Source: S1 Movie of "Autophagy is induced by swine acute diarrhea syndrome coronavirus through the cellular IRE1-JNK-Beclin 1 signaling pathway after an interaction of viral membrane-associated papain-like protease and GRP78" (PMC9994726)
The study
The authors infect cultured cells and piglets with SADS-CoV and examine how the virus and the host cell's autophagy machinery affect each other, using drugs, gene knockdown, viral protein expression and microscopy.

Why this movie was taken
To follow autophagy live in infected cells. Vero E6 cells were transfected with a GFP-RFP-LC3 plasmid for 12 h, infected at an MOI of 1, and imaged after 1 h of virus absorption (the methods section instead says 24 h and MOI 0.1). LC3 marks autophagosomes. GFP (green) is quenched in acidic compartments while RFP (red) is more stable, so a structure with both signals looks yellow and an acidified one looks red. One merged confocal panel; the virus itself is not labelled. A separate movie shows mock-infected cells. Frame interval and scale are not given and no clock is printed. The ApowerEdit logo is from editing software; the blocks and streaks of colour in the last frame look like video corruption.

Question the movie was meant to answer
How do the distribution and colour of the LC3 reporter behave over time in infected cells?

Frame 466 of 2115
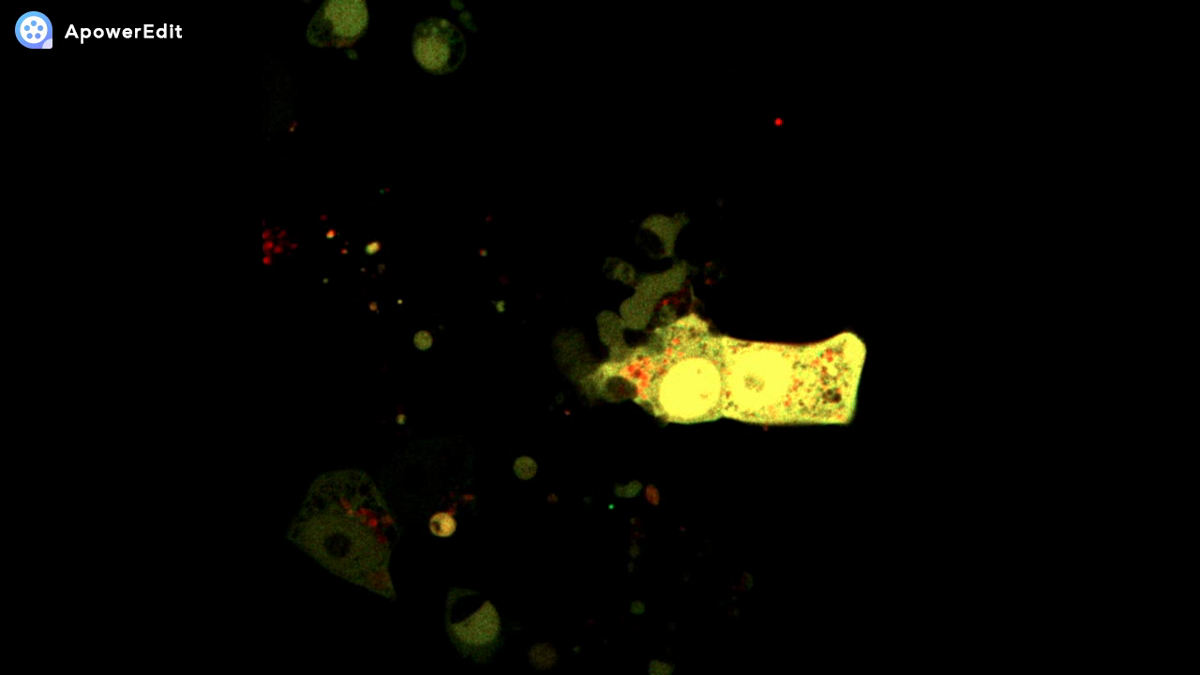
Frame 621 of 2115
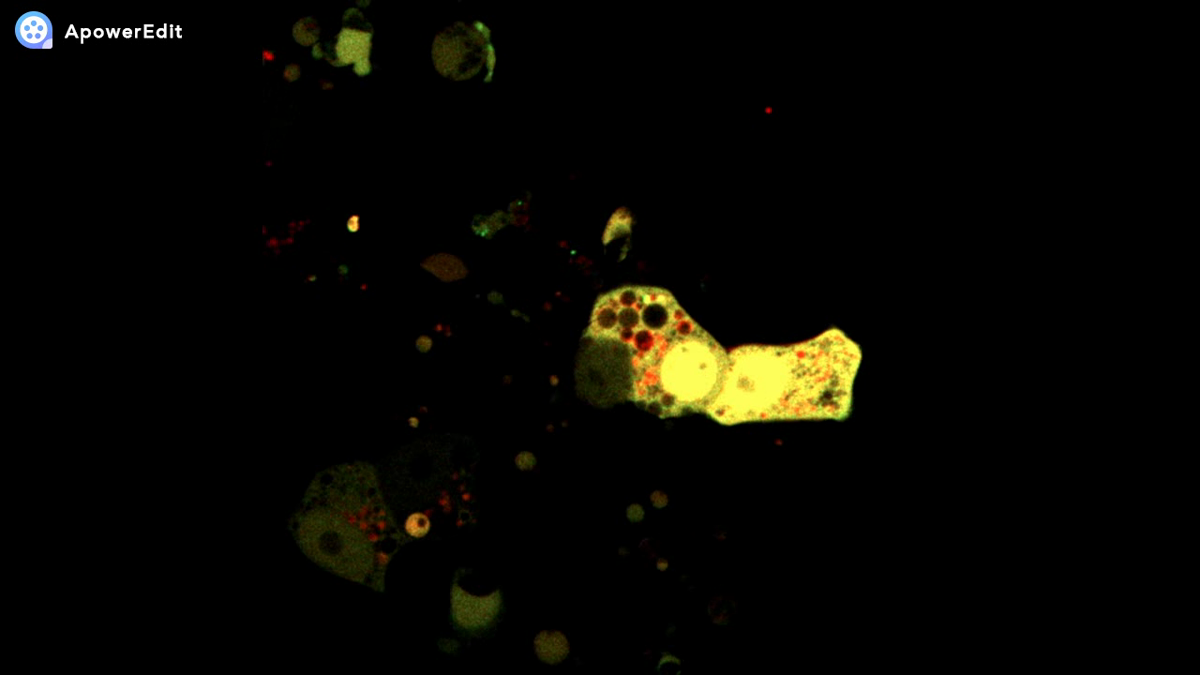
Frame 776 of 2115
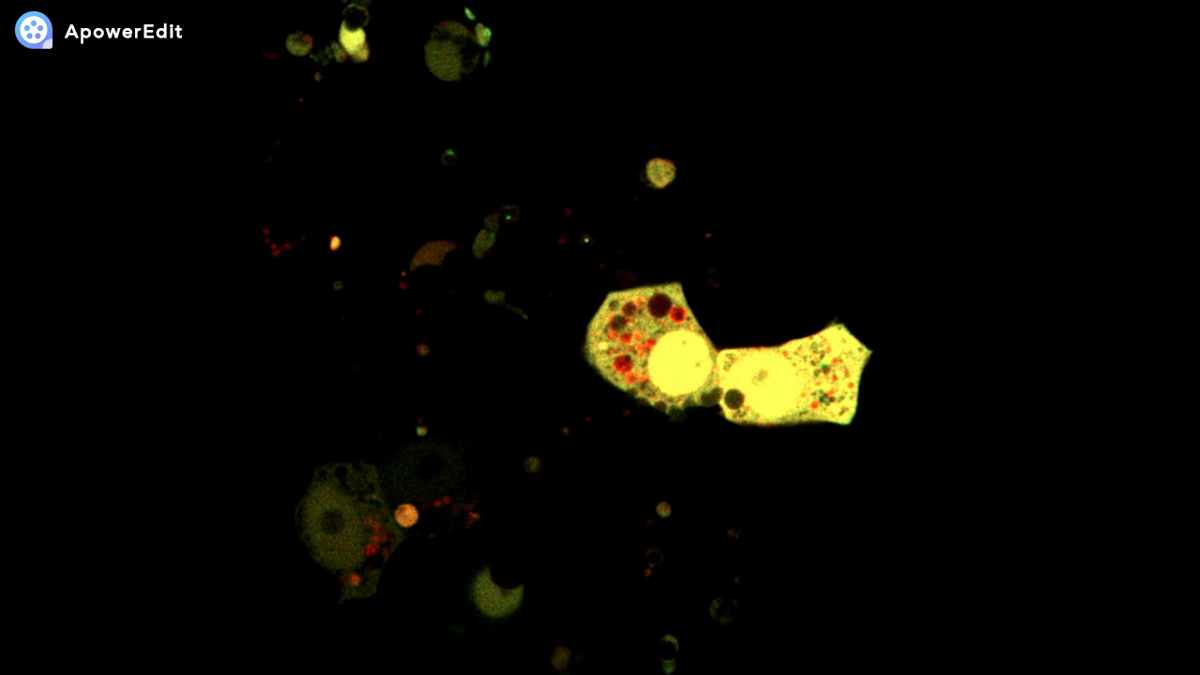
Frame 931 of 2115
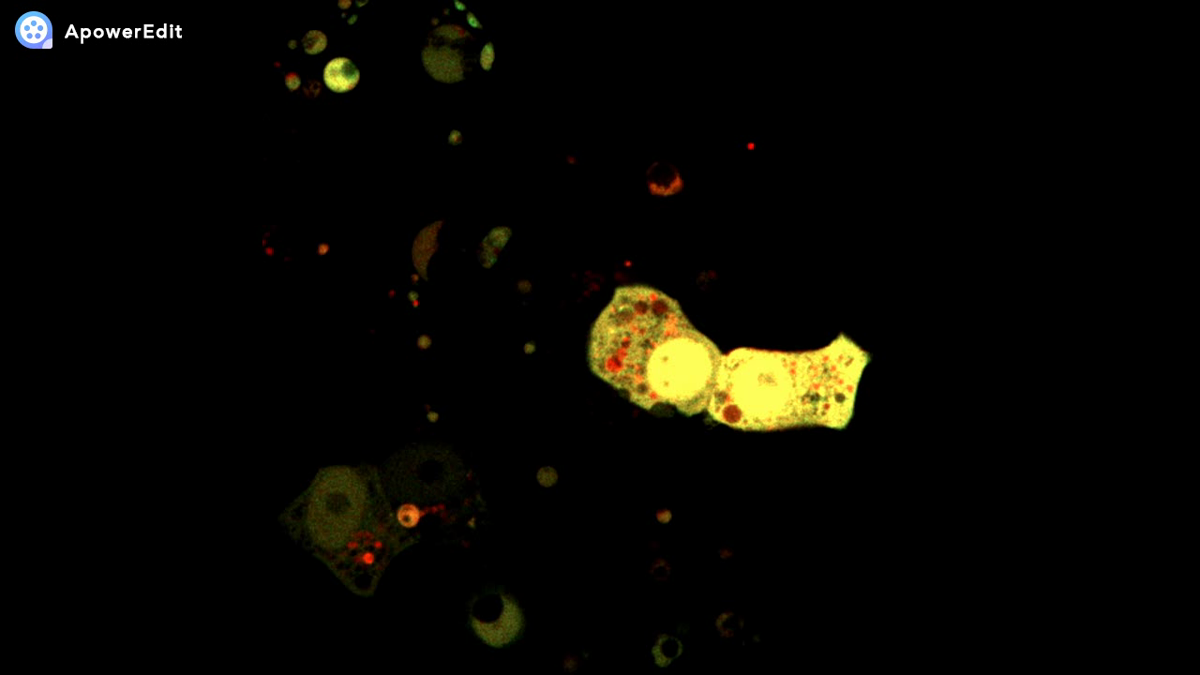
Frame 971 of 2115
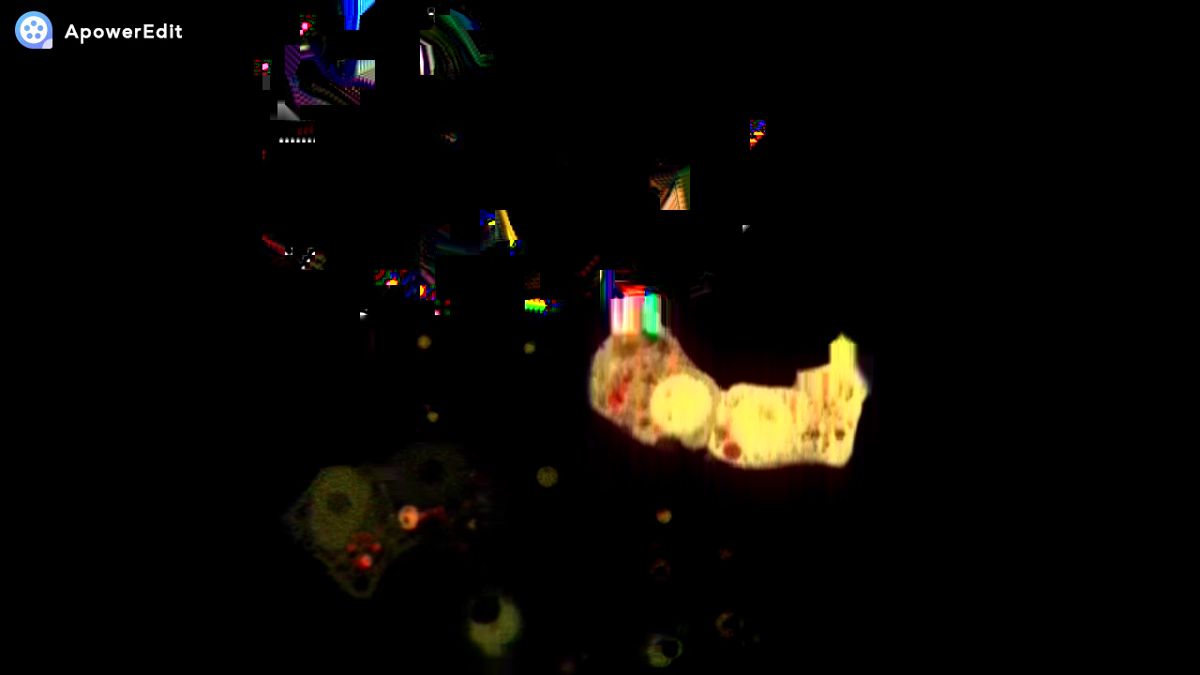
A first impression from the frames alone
A dying cell's reporter ratio swings to RFP-dominant, back to mixed, then to GFP-dominant. The frames show this rounded cell with both signals near 466, RFP-dominant around 497-532, mixed with a mottled interior by about 567-621, and GFP-weighted from about 709 to 931. The notes cover the GFP dip and partial recovery, but not the later GFP-weighted state. Recovery of GFP is expected if an acid interior re-neutralises. Ending GFP-weighted suggests that RFP was also lost, or that the tandem protein was cleaved and its halves were retained unequally. Inference: the cell acidified as a whole, its membranes failed, it equilibrated with the medium, and RFP was lost selectively. This would make a late corpse look like unacidified LC3 in a tandem-reporter assay. Movement through the confocal plane cannot easily reverse a ratio twice.

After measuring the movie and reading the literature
One dying cell turns red, then regains green
In one rounded dying cell of an infected culture, the green half of a two-colour reporter faded while the red half held and much of the green then returned, so the cell turned red and later yellow again; the cause was not tested.

What could not be tested comes first. There is no membrane dye, pH calibration, nuclear marker or raw channel, and the mock movie shows no dying cell to compare before it corrupts. Cause and any link to infection therefore stay open.

The first reader said a rounded dying cell swings from mixed to red, back to mixed, then to green. The first three states are real in this one cell. Green/red starts at 1.31, falls to 0.58, passes 0.97 at frames 585-640 and ends at 1.12. During the fall, green drops by more than half while summed red is unchanged.

The final green-dominant state is not confirmed. Red is not lost late, and separate green fragments beside the cell add to the green look. The raw end ratio is below the start. Correcting for drift leaves it at or below the start with three reference objects and above it with one, a live cell that is also gaining red puncta. There is no good evidence for selective red loss or cleavage.

Four reference objects show no dip and return, so the swing is not a display effect. But it is not general either. Of six dying bodies measured, four became red-weighted and only two returned near 1. The second of these entered already red and tripled in area as it recovered, so a change of focus is possible. One body reddened and stayed red; another stayed brown; two corpses never dipped.

The likeliest reading is that the cell became acid throughout and then drifted back towards neutral as its membranes leaked. The cell swells and the nucleus blurs at 525-533, just before green returns. That timing is suggestive only: nuclear contrast partly comes back afterwards, and summed red falls at the same time, as a changed optical section would also give. A corpse held in an unlabelled neighbour's vacuole is the main rival.

The paper discusses red puncta as maturing autophagosomes. Fig 4E at 12 hpi contains this cell, unmarked, after recovery. The nearest paper I opened shows acidification before nuclear leakage in dying plant cells; acidification of engulfed dying cells and tandem reporters of corpse acidity are also known. What remains new is the return of green in one mammalian cell carrying tandem LC3.

The practical lesson is modest: where red against yellow is scored, dying cells are better left out.

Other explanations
1. Corpse engulfed by an unlabelled neighbour, acidified in a phagosome or entotic vacuole, then released or neutralised: about 22%. For: whole-body reddening is the expected readout (PMC11024195); the body near (690,180) reddens and stays red. Against: PMC7822940 describes vacuole pH continuing to decline; swelling and blurring fit a free dying cell. An unlabelled host would be invisible, so it is untested.
2. Change of optical plane or overlapping object: about 14%. For: the cell's cross-section and summed red change at 525-585, and the smaller ball triples in area as it recovers. Against: the fall at 477-505 comes earlier with summed red constant, and masking the green fragments keeps the swing.
3. Shared local medium change: about 5%. For: the named cell and the ball reach their minima at nearly the same frames (517-525). Against: the corpse between them shows no dip.
4. Bleaching, display gain or codec: about 2%. Against: green returns and 4 reference objects show no dip.
5. Selective RFP loss or tandem cleavage (the reader's): about 2%. Against: red is flat late. For: one of four drift corrections puts the end ratio above the start.

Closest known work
NEAREST OPENED: PMC7615778, dying Arabidopsis root-cap cells: acidification comes before nuclear leakage, then the plasma membrane admits propidium iodide while keeping reporter protein inside. Same: a dying cell acidifies as a whole, with later barrier loss. Differs: plant developmental death, and no return of GFP in the passages read. Left as new here: the return of green, in one mammalian cell carrying tandem LC3.
PMC7822940 (opened): keima in cell-in-cell death; moderate pH decline precedes apoptosis and vacuole pH keeps falling. Differs: engulfed cells, no return described in the passages read.
PMC11024195 (opened): mCherry-eGFP in apoptotic cells loses green with acid; acidification is by the phagocyte.
PMC7054944 (not opened, abstract): SADS-CoV causes caspase-dependent apoptosis.
PMC7184752 (not opened, abstract): the nuclear envelope becomes leaky in apoptosis.
PMC4207750 (not opened, abstract): green tags of tandem LC3 and their pH sensitivity.

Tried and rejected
Global drift or bleaching as the cause of the dip: rejected with 4 reference objects, though drift does affect the size of the late recovery. Duplicate images: removed. Saturation: none in this cell. Green fragments: masked; they explain part of the late look but not the dip. Two segmentations agree on the dip and on a raw end ratio below the start. Mock movie as negative control: unusable. Frames after 931: corrupted, not used. The merged 8-bit display has unknown gamma and clipped black, so ratios are relative and not pH.

